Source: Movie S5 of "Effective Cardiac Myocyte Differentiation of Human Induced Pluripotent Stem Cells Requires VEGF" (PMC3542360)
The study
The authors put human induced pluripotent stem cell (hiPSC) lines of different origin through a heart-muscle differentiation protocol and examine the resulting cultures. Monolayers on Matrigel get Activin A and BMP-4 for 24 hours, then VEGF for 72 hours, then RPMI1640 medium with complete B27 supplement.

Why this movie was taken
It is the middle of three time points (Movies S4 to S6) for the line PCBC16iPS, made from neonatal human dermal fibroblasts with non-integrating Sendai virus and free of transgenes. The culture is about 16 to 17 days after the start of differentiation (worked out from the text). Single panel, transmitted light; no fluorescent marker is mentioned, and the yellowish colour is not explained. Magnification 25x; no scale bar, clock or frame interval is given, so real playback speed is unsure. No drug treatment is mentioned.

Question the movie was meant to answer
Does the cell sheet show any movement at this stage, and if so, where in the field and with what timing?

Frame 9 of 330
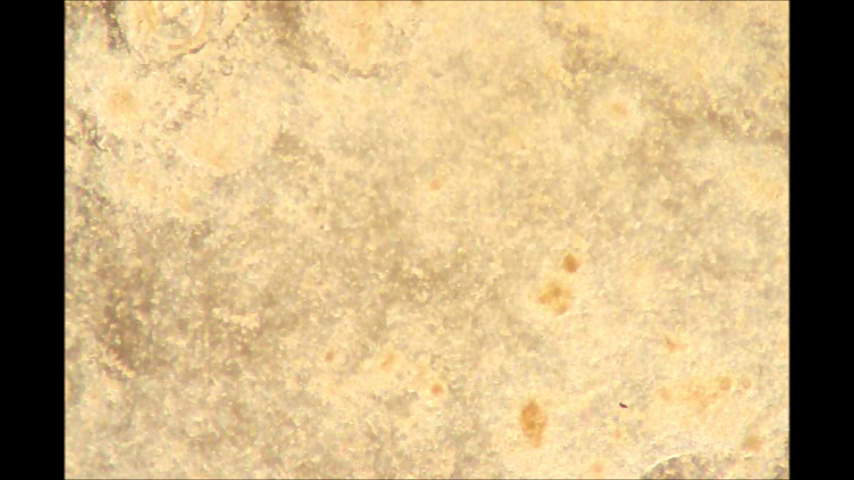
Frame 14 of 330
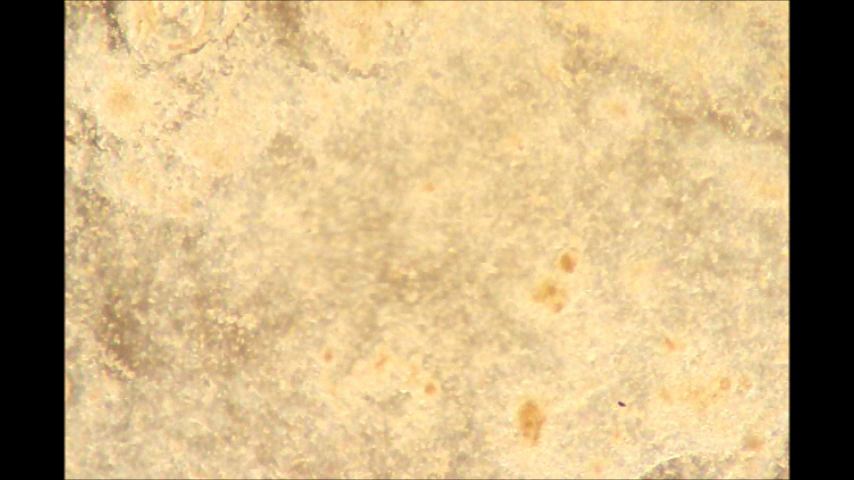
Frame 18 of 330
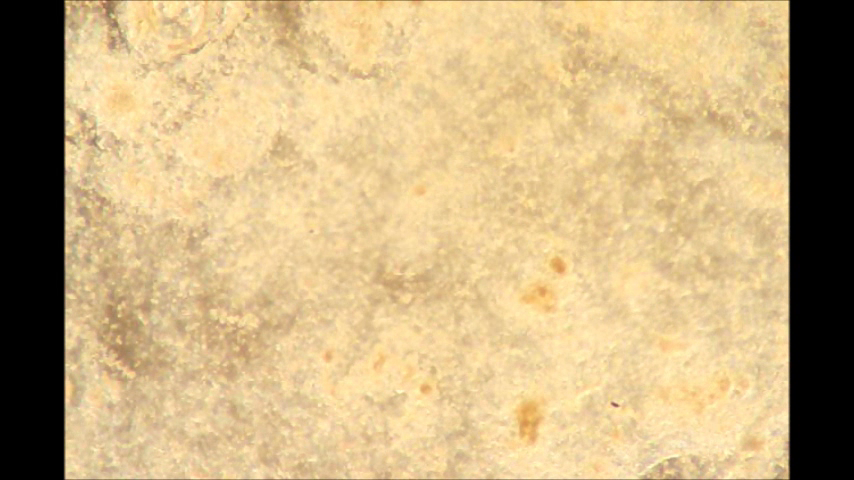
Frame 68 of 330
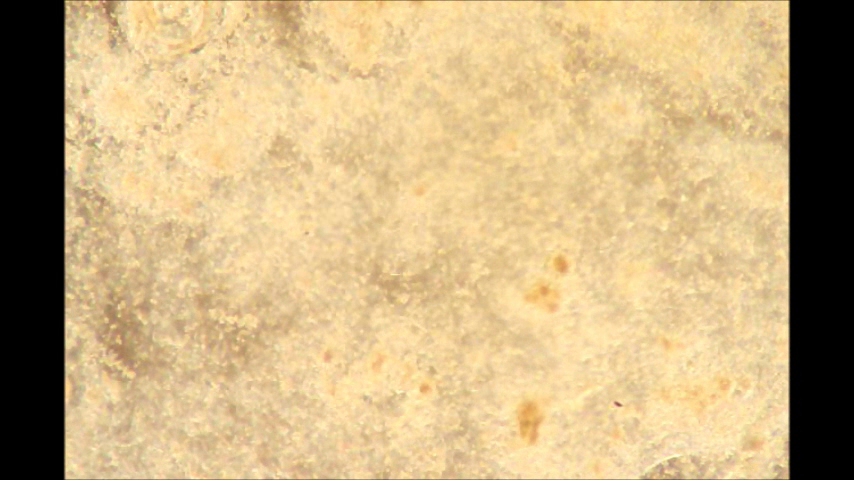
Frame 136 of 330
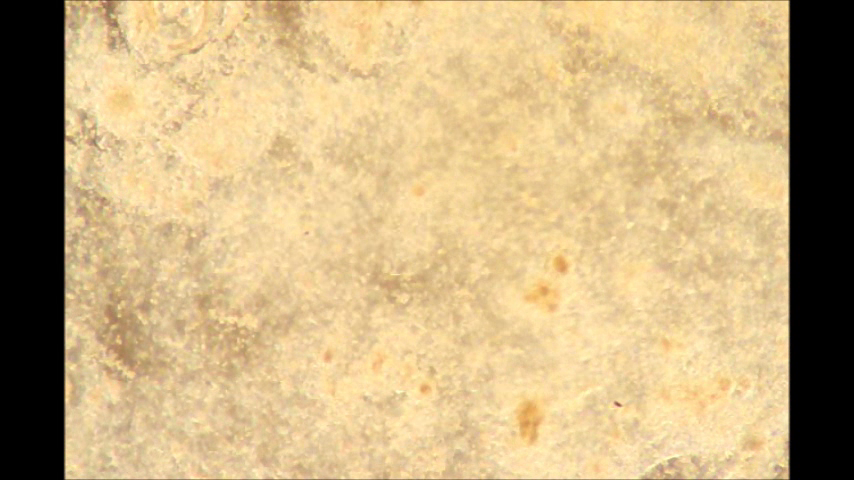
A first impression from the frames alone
The granular margin twitches briefly and lets go before the centre's fastest pull. Seen: the kymograph through the granular margin shows about 19 short excursions, each lasting roughly six or seven of about 17 frames, with long quiet intervals. The centre spends about half of each cycle returning. In the first beat the margin peaks near frame 11 and is already going back while the centre is speeding up toward it (frame 14). Inference: neighbouring regions may be in a relay or tug-of-war, in which the later and perhaps stronger central contraction pulls the margin back and cuts its excursion short. The margin myocytes could instead have a genuinely shorter contraction, or be better anchored so that they spring back faster.

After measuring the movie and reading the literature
Margin turns back as contraction wave passes
In one film of a sheet of lab-grown human heart cells the left edge turned back before the middle pulled fastest in all 17 beats measured, which fits a left-to-right wave of contraction better than the middle cutting the edge's contraction short.

What could not be tested comes first. No voltage, calcium or force was recorded and nothing was cut, so any cause is inferred. The one comparable movie, S6, does not repeat the timing: there the margin peaks before the centre's fastest pull in 0 of 9 beats at x=348 and x=420, 5 of 9 at x=492, and 9 of 9 only at x=600.

Movie S5 shows a regularly beating sheet of human iPSC-derived heart muscle. The first reader saw the left margin twitch briefly and return before the centre's fastest pull, and proposed that the centre cuts the margin short. After removing repeated frames, tracking gives a beat of 13.77 distinct frames.

The order of events is real in S5: in 17 of 17 beats the margin peaks first, by 2.73 +/- 0.12 frames at x=432 and 4.06 +/- 0.10 at the central mark. Brevity is mostly a mismatch of measures. Like for like, half widths are 4.3-4.5 at the margin and 4.9-5.1 at the centre, although the margin does rest longer.

Local shortening tells more than position. The margin strip has started to shorten before the margin turns in 17 of 17 beats, and the wider margin-to-centre distance has not lost 10% of its range in any. Margin shortening lasts 7.6 frames, outlasting the displacement. It is longer than the adjoining strips (4.9-5.9) but shorter than the centre (8.1-10.3), so durations are not equal and the reader's own refutation is not met. Also against a clean dismissal, tissue at x=312-432 begins moving left slightly before the margin turns, in 17 of 17 beats.

Over the field a wave of shortening runs from lower left to upper right (R2 0.93). In 279 of 296 qualifying patches, 24 of 25 at the left margin, the turnaround is within one frame of local fastest shortening; shuffling gives 31%. For a travelling wave this is nearly an identity, so it shows a wave, not a mechanism. S6 also has a wave, but its shuffle control is high (60%) and its left-margin patches fail (0 of 2; 13 of 15 at the loosest threshold). A simple elastic model can reproduce the brief upstream excursion, but only with some settings.

The text read and Figures 1 and 3-7 do not analyse motion. The nearest opened paper, PMC7511828, already shows contraction waves setting motion in such sheets. What is left is a new example, in one culture, of a known kind.

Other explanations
1) Later central contraction cuts the margin excursion short (reader). For: margin and centre move towards each other during the return, and the centre's early leftward motion precedes the turn at x=312-432 (17/17). Against: the centre's fastest pull comes 2.7-4.1 frames after the turn (17/17); the margin-to-centre distance has barely begun to shorten (0/17 past 10%); margin strain (7.6) outlasts its displacement (4.3); no beat-to-beat link between margin width and centre lag (r = 0.19, n=17, but jitter is only about 0.1 frame, so a weak test). Cutting untested. 0.07.

2) Margin contraction genuinely shorter. For: margin strain 7.6 is shorter than central 8.1-10.3, so the reader's refutation, equal durations, is not met. Against: longer than the three strips next to it (4.9-5.9), and in S5 margin displacement turns at the start of local shortening, not at its end, so duration does not set the early return. 0.08 as the cause of the early return; a duration difference from the centre itself is seen but span-dependent.

3) Margin better anchored and springs back. For: 5 px against 19 px travel. Against: return begins with local shortening. Stiffness not measured. 0.04.

4) Artefact. Duplicates removed, first 15 distinct frames excluded from folded fits, still corners show almost no strain. Focus changes not fully excluded. 0.01.

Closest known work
Nearest opened: PMC7511828 (passages): motion vectors with field potentials in hiPSC-CM sheets; contraction and relaxation waves, suggested passive stretch of the centre, motion direction set by the pacing site. Same: waves set direction and timing of motion. Differs: pacing and electrodes; no margin displacement-versus-strain comparison in the passages read.

PMC9299844 (passages): hiPSC-CM monolayers on rigid plastic show multiphasic motion although action potentials are alike; a spring model has some cells stretched by others. Same: local motion does not equal local contraction. Differs: heterogeneity and adhesion, not a field-wide wave.

PMC6895104 (passages): displacement and strain by image correlation in beating cardiomyocyte tissue, with contraction origins and propagation to neighbours. Same method and kind of result.

PMC10716988 (search opening only, not opened): early shortening then rebound stretch in early-activated ventricular wall.

Left as new: only the numbers for this one culture, that margin displacement turns back as margin shortening begins.

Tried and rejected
Raw-frame timing: duplicated frames. First tracking hit its 14 px search limit; redone with 22 px. Displacement space-time panels of a check averaged the wrong axis and are not used. A check stopped on an empty region; replaced by a check. Its regional half widths (margin 4.86, centre 4.91, mark 5.33, right 4.96) show even less margin shortening than a check. First 1D model gave little positional difference. My earlier claim that S6 repeats the finding was withdrawn after a check. Margin span 96-144 (11.5) was set aside as plateau-like, which is a choice; 144-192 gives 6.3. Speed in mm/s not attempted: no scale bar or clock.

